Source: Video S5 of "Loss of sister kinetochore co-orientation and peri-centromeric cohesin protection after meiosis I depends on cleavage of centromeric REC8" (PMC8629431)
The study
The authors move spindle-chromosome complexes (SCCs) between mouse oocytes to ask what controls sister kinetochore attachment and cohesion near centromeres in the two meiotic divisions. Here they test the role of the protease Separase, using oocytes lacking it (Sep (−/−)) injected with mRNA for active Separase (SEP, left panel) or a catalytically dead version (C2028S, right panel).

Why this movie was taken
The C2028S donor oocyte had already extruded a polar body; its SCC was fused with a wild-type meiosis I oocyte whose own chromosomes had been removed. The exact donor stage for SEP is not stated in the text available. After a division in the host, oocytes were artificially activated (strontium medium) to trigger a further division. Magenta: H2B-mCherry, chromosomes. Green: eGFP-CENPC, kinetochores. Confocal live imaging; methods give 26 sections 2 µm apart, every 15 min. Cytochalasin B was used to block cytokinesis in activated oocytes. No clock or scale bar is visible in the supplied frames.

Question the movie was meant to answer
What do the transferred chromosomes do after activation, and do the two panels differ?

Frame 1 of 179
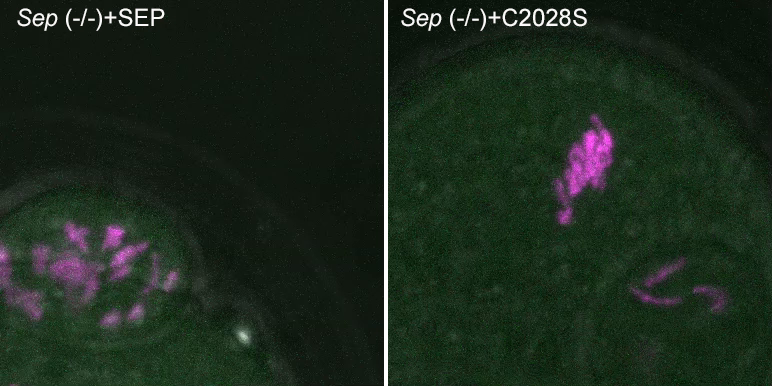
A mouse oocyte normally divides twice on one set of replicated chromosomes. At anaphase I, Separase cleaves the cohesin subunit Rec8 on chromosome arms, which resolves the chiasmata and lets homologues part. Shugoshin-PP2A shields centromeric Rec8, and sister kinetochores act as one unit. In meiosis II the sisters bi-orient, and activation, normally by sperm, frees Separase to cut the remaining Rec8. Earlier work showed that catalytically dead Separase can support polar body extrusion without splitting bivalents. C2028S chromosomes can therefore pass through a first exit uncleaved and then meet wild-type Separase in the host. Strontium now asks whether, after the host division, they can still divide again, and so whether sister attachment and centromeric protection depend on Separase's earlier cutting or on the host's cell-cycle stage.

In both panels H2B marks condensed chromosomes with no nucleus, so the chromatin is still in an M-phase-like state. In the C2028S oocyte most chromosomes form a compact, elongated group in the cytoplasm, probably aligned on a spindle seen side-on, while a few slender ones lie inside a rounded outline that may be a polar body. SEP chromosomes are dispersed in a bulge at the oocyte edge, possibly also a polar body. CENPC shows no clear kinetochore foci, so sister attachment cannot yet be judged.

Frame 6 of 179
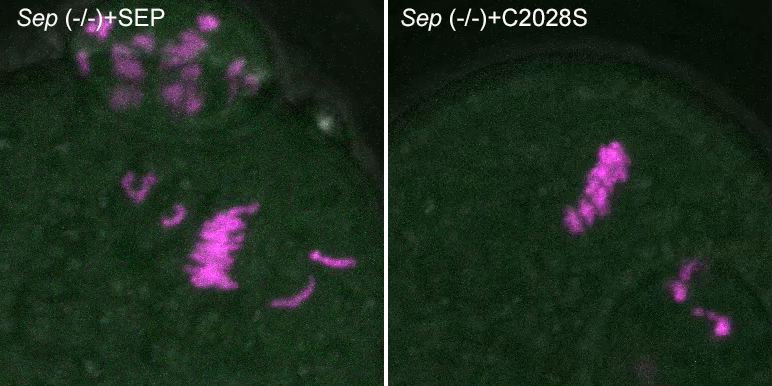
The SEP oocyte holds a second chromosome set at metaphase. A reframed view, not chromosome migration, reveals it: the debris and bulge shifted together. The dispersed chromosomes seen earlier are therefore only the set in the bulge, now more convincingly a polar body, so the earlier description of that panel was incomplete. Inside the oocyte most chromosomes form a comb-edged plate, as expected when spindle forces pull on attached chromosomes from both poles. Four slender chromosomes lie off it, two on each side. One is V-shaped, as a telocentric mouse dyad would be if its sister arms were released but its centromeres still joined; the thinner rods could be single chromatids, but CENPC shows no foci to settle this.

In the C2028S oocyte the chromosome group has tightened into a narrower, straighter plate, probably through continued alignment. The chromosomes by the rounded outline look shorter and clumpier, perhaps because they rotated. Neither plate has split, so anaphase has not begun.

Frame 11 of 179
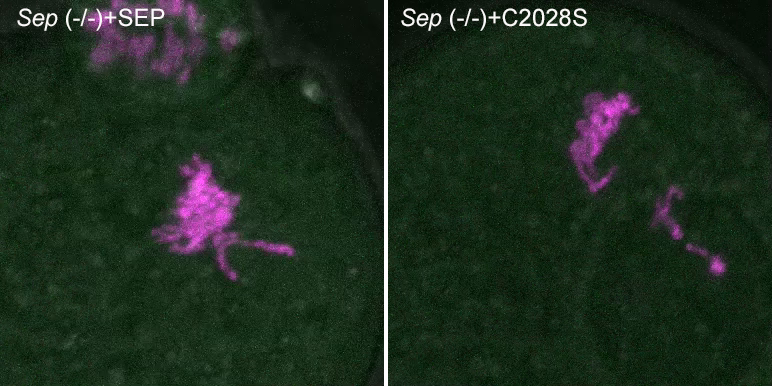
The SEP oocyte still has one chromosome mass, but its orderly metaphase plate has become broader and frayed. The four off-plate chromosomes are no longer seen apart from it. Two long arms now project from the mass and seem to converge at its edge, so the two outlying rods on that side have probably been drawn in. Kinetochore-led congression would leave telocentric arms trailing like this, but CENPC still shows no foci. The pair on the other side may have joined too, or moved out of view. Spindle rotation could also explain the broader plate, and early anaphase is possible, although no two sets have parted.

In the C2028S oocyte the plate has loosened and curved, and a V-shaped chromosome hangs from one end, perhaps a dyad with open arms and joined centromeres. The stray chromosomes look longer and thinner again, which favours rotation over real compaction earlier. All of this appears as one abrupt step, probably a single imaging interval. Chromatin stays condensed in both oocytes, so neither has visibly left M phase.

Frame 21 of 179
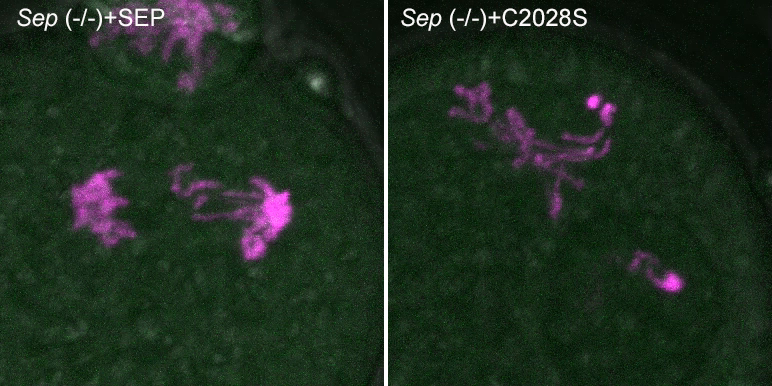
Anaphase has begun in the SEP oocyte, and most chromosomes have started toward the poles together. The plate first became a spindle-shaped array, many slender arms trailing from leading ends as kinetochore-led movement would produce; it then resolved into two compact masses. A few strands still lag behind one of them. One V-shaped chromosome, with a second piece beside it, lay off the spindle near one pole and then joined that pole's set, so this pair may have gone to one side together. If these chromosomes were dyads, Separase cleavage of Rec8 is the likely trigger, but rods and V shapes cannot be sorted reliably into chromatids and dyads without CENPC foci, so this image alone does not say which division it is.

The C2028S plate first regrouped into a wedge, then opened into scattered clusters and long strands. This could be a disordered anaphase, with some linkages resisting or poor attachment, or a disrupted spindle; no two clean sets exist yet. Just before this, one stray resolved into an inverted Y, suggesting arms open but one end joined. It appears to lie outside the rounded outline, so it was probably in the oocyte rather than the polar body, and it may since have joined the main group.

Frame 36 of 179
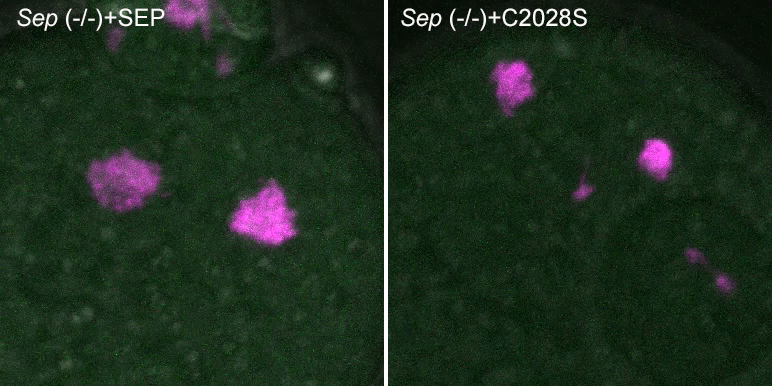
Both oocytes have completed bulk chromosome segregation and are passing into telophase, so the C2028S clusters described last time were a disordered anaphase rather than a spindle that had failed. In this oocyte the long strands drew apart into two sets within about one imaging step, while one chromosome stayed behind, first joined to one set by a fine thread. That chromosome still trails a thin strand, which could reflect merotelic attachment or residual linkage. If these chromosomes entered the division as dyads, the cohesion that survived the host division has mostly been released, probably by the host's own Separase; the movie shows the parting, not the cleavage.

The SEP oocyte had a laggard too, on a fine thread stretched between its sets; it persisted, then vanished, either joining the nearer set or leaving the plane. All four main sets have contracted into clumps with individual arms no longer visible, as expected when Cdk1 activity falls, but none is yet a smooth nucleus. No furrow separates them, consistent with cytochalasin B. Without CENPC foci, equal sister separation remains unproven.

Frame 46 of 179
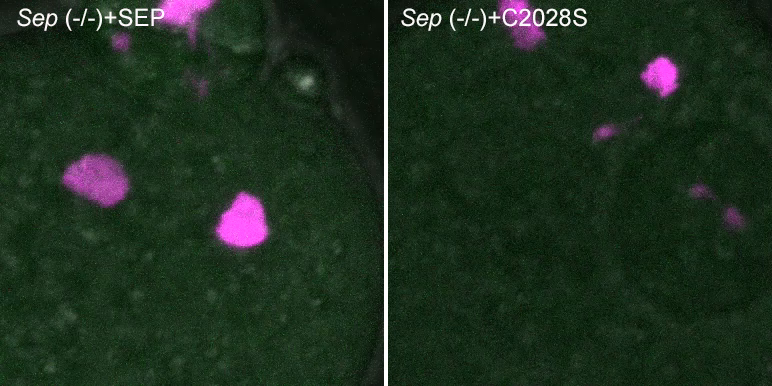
The SEP oocyte is moving further through telophase, its two chromosome sets fusing into single chromatin bodies. The ragged outlines first tightened, then became smooth within about one imaging step, in the dimmer set as well as the brighter one, so saturated signal alone does not explain the change. In other cells, falling Cdk1 activity lets chromosomes cluster and the DNA-bridging protein BAF bind them into one mass for the nuclear envelope to enclose; that is probably happening here, although neither mass has swollen into a nucleus. Chromatin in the polar body remains irregular, with separate strands.

The C2028S sets stay apart but keep rougher edges. One seemed to shrink and recover while the polar-body chromosomes vanished and returned, which fits a focus shift. The lagging chromosome remains isolated, its fine strand now pointing toward the nearer set without approaching it. It was probably left behind as spindle forces waned, and could later form a micronucleus.

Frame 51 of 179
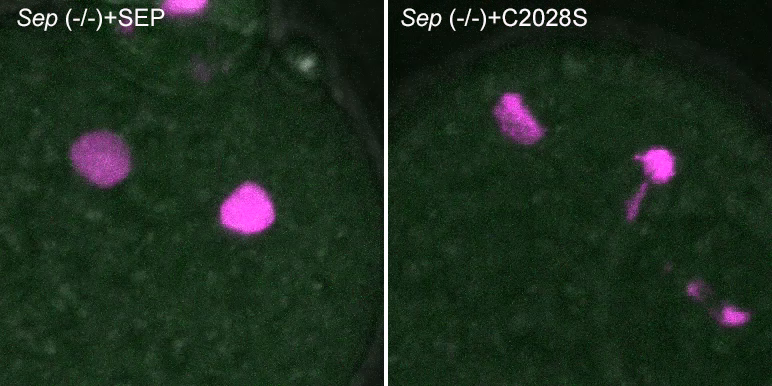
The lagging chromosome in the C2028S oocyte is being recovered by the nearer set, so my suggestion that it had been left behind as spindle forces waned now looks wrong. It has roughly halved its distance to that set, and its thin end now reaches or nearly touches the mass. The layout of the polar-body chromosomes barely changed, and the gap between the two sets, one of them partly out of view at the start, narrowed by no more than about a tenth, so reframing or rotation alone does not explain this. Residual spindle microtubules probably pulled it late, as when a merotelic attachment resolves, although a recoiling chromatin tether could do the same. The receiving set has rounded, but one short arm still projects toward the other set, which remains elongated; chromatin merging is therefore less complete here.

In the SEP oocyte both masses have rounded further, the dimmer almost to a disc, without clear enlargement. This suits nuclear envelope assembly around merged chromatin, before decondensation and import swell a nucleus; no envelope marker shows it directly.

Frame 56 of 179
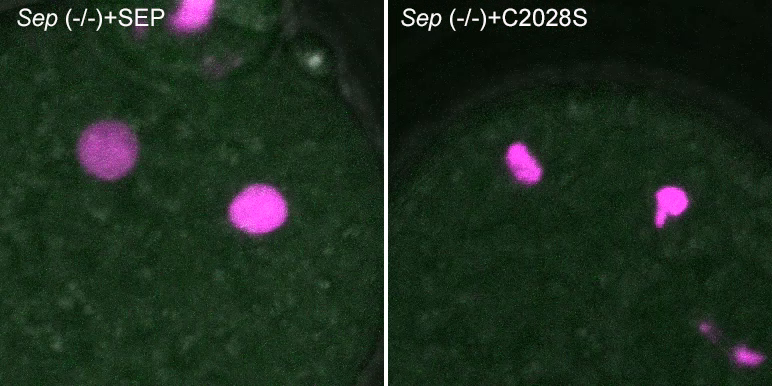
The C2028S oocyte has now almost fully recovered its lagging chromosome: the strand is continuous with the nearer set, leaving only a short stub, its far tip less than half as far from the mass as before. A late pull by spindle remnants still fits, but so does merging chromatin reeling in a tether, because this set's other projecting arm has also disappeared and the opposite set has shortened into a smoother rod. The two sets have kept their spacing while the whole view shifted. The laggard will probably share a nucleus rather than form a micronucleus, although joining this set does not prove it segregated correctly.

In the SEP oocyte the dimmer mass is now a smooth disc and the brighter one a smooth oval, consistent with a nuclear envelope closing around each, with little clear swelling yet. The C2028S oocyte's lag may simply reflect its later anaphase rather than a defect in nuclear assembly.

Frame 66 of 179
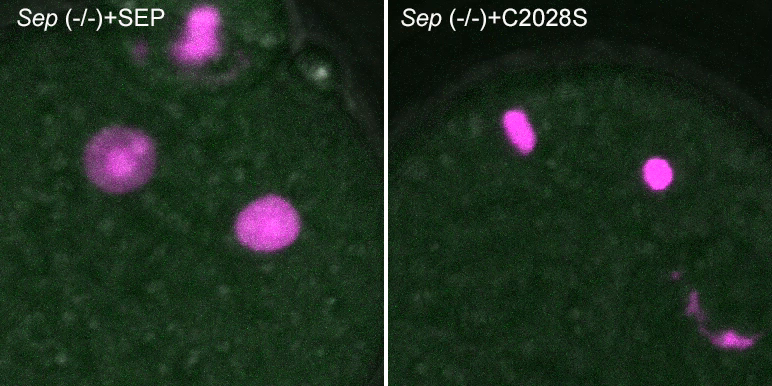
The SEP oocyte is now turning its two chromatin masses into nuclei. Over about two imaging steps the dimmer one grew roughly a fifth in diameter, while its even H2B signal resolved into brighter patches on a paler background; the brighter one enlarged less and dimmed slightly. Swelling with dilution suggests that sealed nuclear envelopes are importing protein while chromatin decondenses. The patches are probably compact heterochromatin, which in mouse pronuclei gathers around nucleolar precursors. This is the clearest sign yet that these chromosomes have left M phase after dividing. The polar-body chromatin stays clumped and has not formed such a nucleus.

In the C2028S oocyte the last stub of the laggard disappeared in one step, leaving a smooth, rounded mass. Focus shifted then, but the polar-body chromosomes later returned and the stub did not, so it has most likely merged. The sister set remains a dense rod, and neither has swollen, so this oocyte is still in late telophase.

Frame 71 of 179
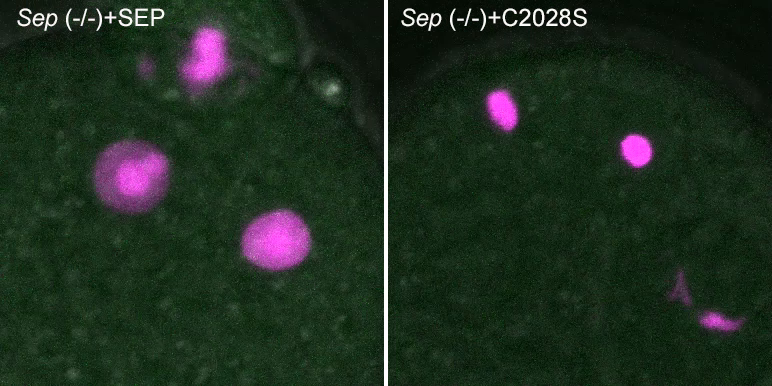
The SEP oocyte's two nuclei are still forming, now more gradually. The dimmer one has widened slightly, and its H2B signal has separated into a bright central domain, with a lobe reaching toward the periphery, inside a paler, even rim. The rim probably contains imported soluble H2B-mCherry and decondensed chromatin, while the core may be chromatin that has yet to open. No H2B-poor nucleolar precursors are visible, so my suggestion of heterochromatin gathered around them lacks support. The second nucleus is following, slightly larger with a dimmer margin. Both share cytoplasm, so its delay may reflect local envelope assembly or focal depth.

In the C2028S oocyte the rod-shaped set is rounding into an oval, but both sets stay small and dense, without visible nuclear swelling. A slender inverted-Y chromosome has reappeared beside the polar-body chromosomes. It lies inside the rounded outline, whereas the earlier stray lay outside it, so it is probably polar-body chromatin and does not show what became of that stray. Its ends may still be joined, but without CENPC foci centromeric cohesion cannot be confirmed.

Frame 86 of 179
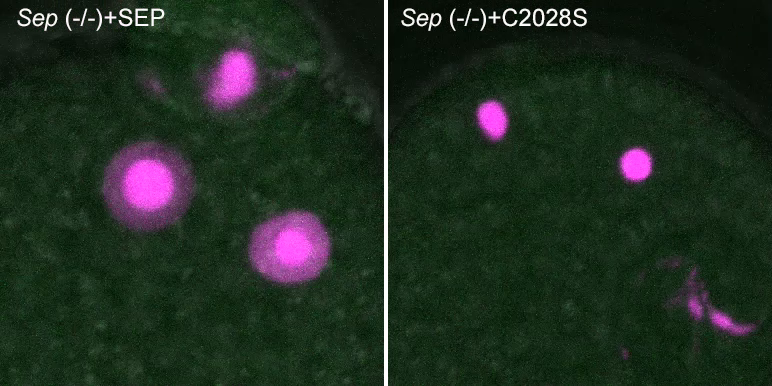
The SEP oocyte's two nuclei continue to grow, each building a spherical internal body. In the dimmer nucleus, the core's lobe rounded into it within about one imaging step, as liquid-like bodies do when they coalesce; in mouse pronuclei, small nucleolar precursor bodies fuse into one large body in this way (PMC6101414). The core then grew and brightened while the nucleus widened by roughly a fifth; the second nucleus follows with a smaller core. Chromatin still opening should fade and spread, so my reading of the core as unopened chromatin now looks doubtful. It is more probably a nucleolar precursor body gathering excess H2B-mCherry, within a rim of nucleoplasm and decondensed chromatin, though there is no nucleolar marker to confirm this.

The C2028S sets have rounded slightly but remain dense and unswollen. SEP nuclei were already swelling at an earlier time after their anaphase, so later division alone explains the lag less well. More strands beside the inverted Y appeared in abrupt steps inside the same outline, probably through rotation of the polar body.

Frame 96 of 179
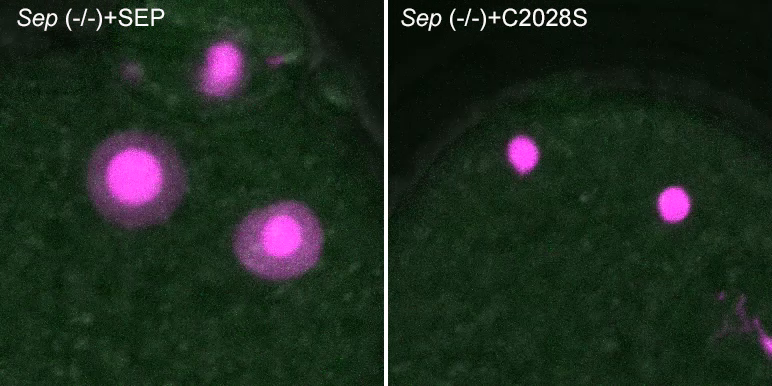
The SEP oocyte's two nuclei are still enlarging, but only by roughly a tenth in diameter over about two imaging steps. Their internal bodies are growing with them while the surrounding nucleoplasm fades, most clearly in the second nucleus, which is catching up. H2B-mCherry is therefore probably being diluted by swelling and partitioning into the core, which strengthens the nucleolar-precursor reading, although chromatin condensed around such a body could also contribute. The two nuclei keep their spacing, with no sign yet of pronuclear approach.

The C2028S sets remain dense, with no paler nucleoplasm. One has shortened slightly but keeps a small point; the other has become a little more oval and about 4% wider, which could be rotation or the very start of swelling. More time has now passed since its anaphase than the SEP oocyte needed, so the delay is real. In fertilised mouse eggs MAPK activity outlasts Cdk1 and its fall is needed for pronuclei, although in artificially activated eggs that requirement has been questioned (PMC4058113); slower exit from meiosis here is one possible cause. With one oocyte per panel, it cannot be assigned to Separase.

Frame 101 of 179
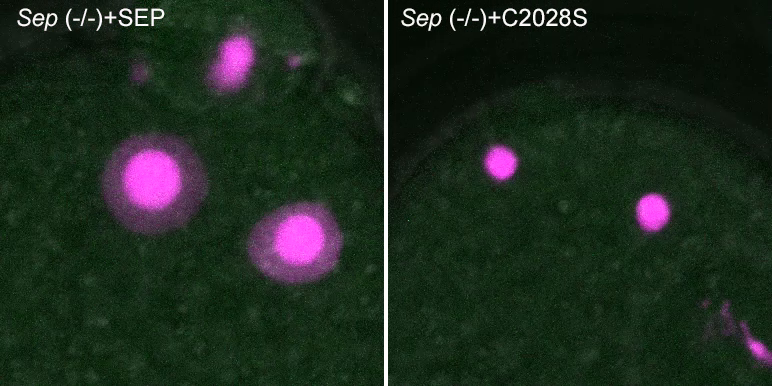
The SEP oocyte's second nucleus is now mainly enlarging its internal body, which has widened by roughly a fifth within about one imaging step while the nucleus itself grew only by about 5%. Its nucleoplasm has faded as well, so swelling alone is unlikely to explain the dilution: H2B-mCherry is probably moving from nucleoplasm into the core, as expected if a nucleolar precursor body takes up excess histone. A section passing nearer the core's middle could add to the apparent growth. In the leading nucleus, core and envelope have grown by about 2% and 4%, close to the pace of the previous step, so import there continues steadily. The two nuclei have not approached each other.

One C2028S set has lost its small point and rounded up, probably as the last protruding chromatin merged, although rotation could hide it. The other, nearer the polar-body chromosomes, has widened by another 1–3% and its most intense H2B region has shrunk, so the slight change last time was probably the start of slow swelling. Neither set has a paler nucleoplasm, and this oocyte remains well behind in forming nuclei.

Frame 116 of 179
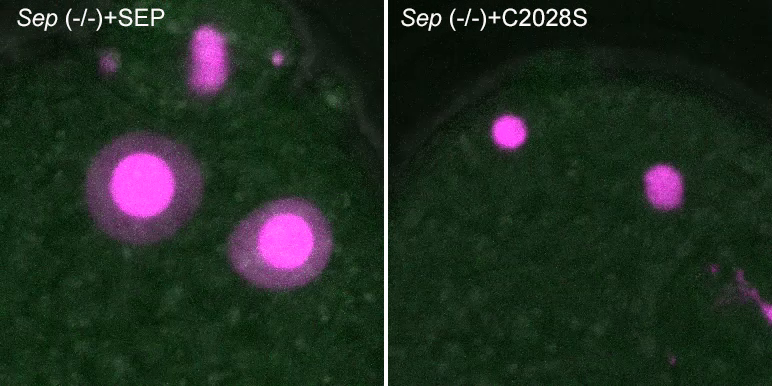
The C2028S oocyte is probably turning one of its chromatin masses into a nucleus. Over about three imaging steps, the set nearer the polar-body chromosomes widened by roughly 15%, continuing its slight earlier swelling, while its H2B signal dimmed and became slightly uneven. Gradual growth with dilution is how the SEP nuclei started, so protein import through a sealed envelope and chromatin decondensation are likely, although a focus change could add to the dimming and no pale nucleoplasm shows yet. The other set stays dense and has widened by only about 5%. As both share cytoplasm, this lag points to local envelope assembly or chromatin state. Nuclear formation in this oocyte now looks late rather than blocked, so its exit from meiosis was probably slow.

In the SEP oocyte, both nuclei have grown by roughly 11–14% and their internal bodies by about 16%, without a marked approach of the nuclei. Core and envelope are still expanding together, as expected while import continues and the cores keep taking up material.

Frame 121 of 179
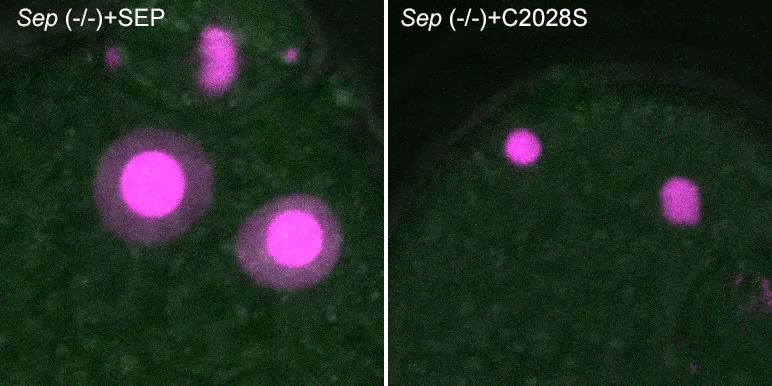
The C2028S oocyte's second chromatin mass may now be starting the change its sister began earlier, but the evidence is weak. In one imaging step this dense, round set widened by only 1–2%, while its H2B signal fell by roughly a tenth from near saturation to a grainier disc. Chromatin beginning to open inside a new envelope would dim in this way. The polar-body chromosomes faded in the same step, however, so a focus shift could explain much of it, and I hold this loosely. The leading set lengthened by up to a tenth but became blunter and more angular instead of rounding up. Its signal is still fairly even, with no pale nucleoplasm or internal body, so import is probably slow. The two sets keep their spacing while the whole oocyte shifts.

In the SEP oocyte, both nuclei and their internal bodies grew only a few percent, and the nuclei have not clearly approached each other. Growth continues slowly at most, and the gap in nuclear development between the two oocytes remains wide.

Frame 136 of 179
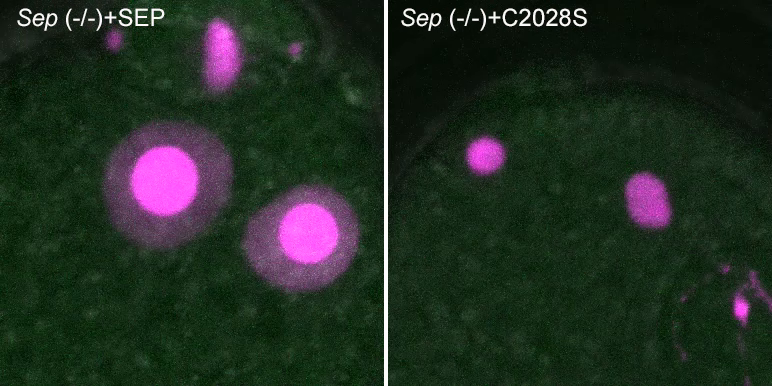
The C2028S oocyte is slowly continuing to open both chromatin masses. The leading set lengthened by roughly 15% over about three imaging steps, and its blunt, angular end smoothed into a tilted oval as its H2B signal faded a little more. The round set widened by only about 5% and stayed grainy and dimmer, even when condensed strands and a bright clump reappeared in the polar body. Focus alone therefore explains that dimming less well than I allowed, and chromatin decondensation with slow import gains support. Neither set has a pale nucleoplasm or an internal body.

In the SEP oocyte, both nuclei widened by nearly a tenth while their internal bodies grew by only about 4%, so core and envelope no longer expand in step. Import probably continues while the supply of excess H2B-mCherry or nucleolar-precursor material to the cores runs down. The gap between the nuclei narrowed through swelling; their centres did not approach, so there is still no pronuclear migration.

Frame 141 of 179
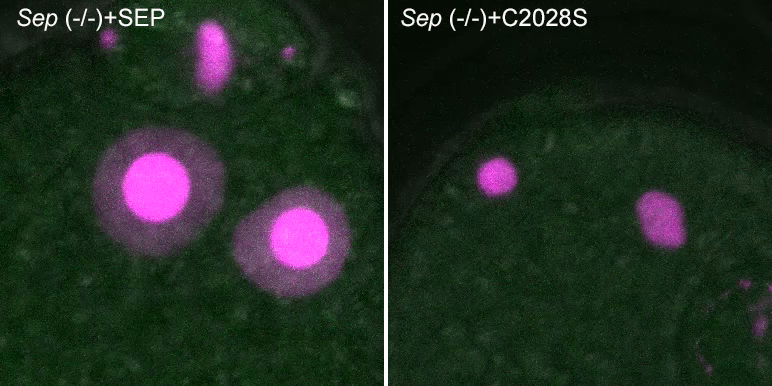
The C2028S oocyte is still opening its chromatin only slowly. The leading set grew by roughly 5% and its H2B signal faded slightly, while its outline became a little more irregular, with a shallow dent on the side facing the other set. Uneven loosening of chromatin that merged incompletely could produce this, but so could a small tilt. The round set widened by a few percent at most. The polar-body clump faded in the same step, so a focus change may contribute to the dimming. Without a pale nucleoplasm or internal body, there is still no clear sign of the vigorous import seen in the SEP nuclei.

In the SEP oocyte, the nuclei widened by only 2–3%, while their internal bodies stayed the same size. This supports the earlier view that core growth is running down before nuclear expansion ends, although the difference is small. The nuclear centres kept their distance, so the two nuclei remain separate with no detectable migration together.

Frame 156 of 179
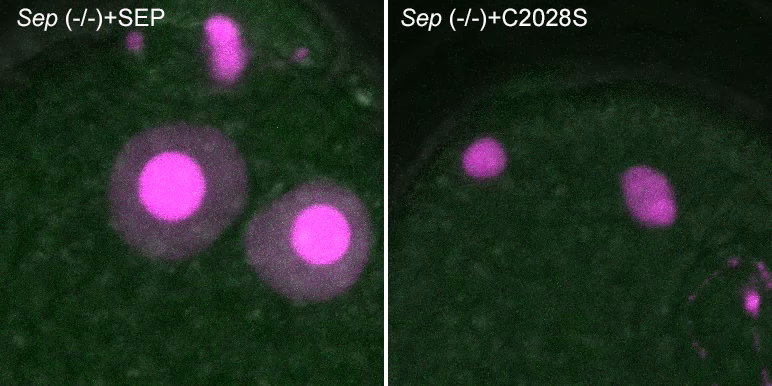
Import is still enlarging the SEP oocyte's nuclei after their internal bodies have stopped growing. Both nuclei widened gradually by roughly 6–7% and their nucleoplasm faded, while each core kept its diameter, which strengthens the earlier hint that supply to the cores has run down. The cores are probably now bodies of stable size in an expanding, diluting nucleoplasm. The gap between the nuclei narrowed through swelling, yet the cores moved slightly apart and now sit off-centre, on the sides facing away from each other. This fits envelopes expanding around bodies that are not held at the centre, rather than pronuclear migration.

In the C2028S oocyte, both chromatin masses widened by roughly 3–7% and dimmed, even as a bright polar-body clump returned, so slow decondensation explains this better than focus alone. The leading set's dent has largely smoothed out, and a rounded domain is emerging gradually at its far end, now about a quarter brighter than the rest. Chromatin may be sorting into denser and looser domains, or H2B-mCherry may be starting to gather in an internal body. The other mass has no distinct core.

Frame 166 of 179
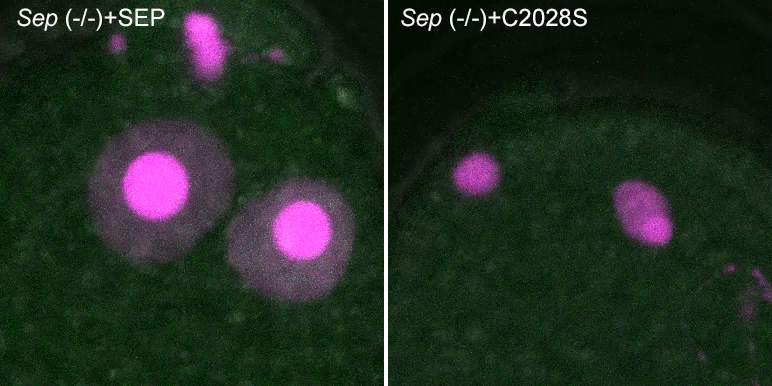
The C2028S oocyte's leading chromatin mass has separated into two clear domains. The brighter end noted earlier has sharpened into a distinct, rounded H2B-rich body, now about 45% brighter than the rest, while the rest kept much the same signal and the whole mass lengthened by roughly a tenth. The SEP nuclei passed through a similar bright-core, paler-surround stage early in their growth, so this is probably a nucleus importing protein while H2B gathers in a nucleolar precursor body. However, this body bulges from one end with a slight notch in the outline, so it could instead be a lobe of unopened chromatin or a small adjoining nucleus. The polar-body clump faded in the same interval, so a tilt or focus change may have helped reveal it. The other mass stays round and uniform, again arguing for local control.

In the SEP oocyte, the nuclei widened by roughly 2–3% around cores of nearly unchanged size. The cores barely changed their separation, so there is still no pronuclear migration, although the swelling envelopes now nearly touch.

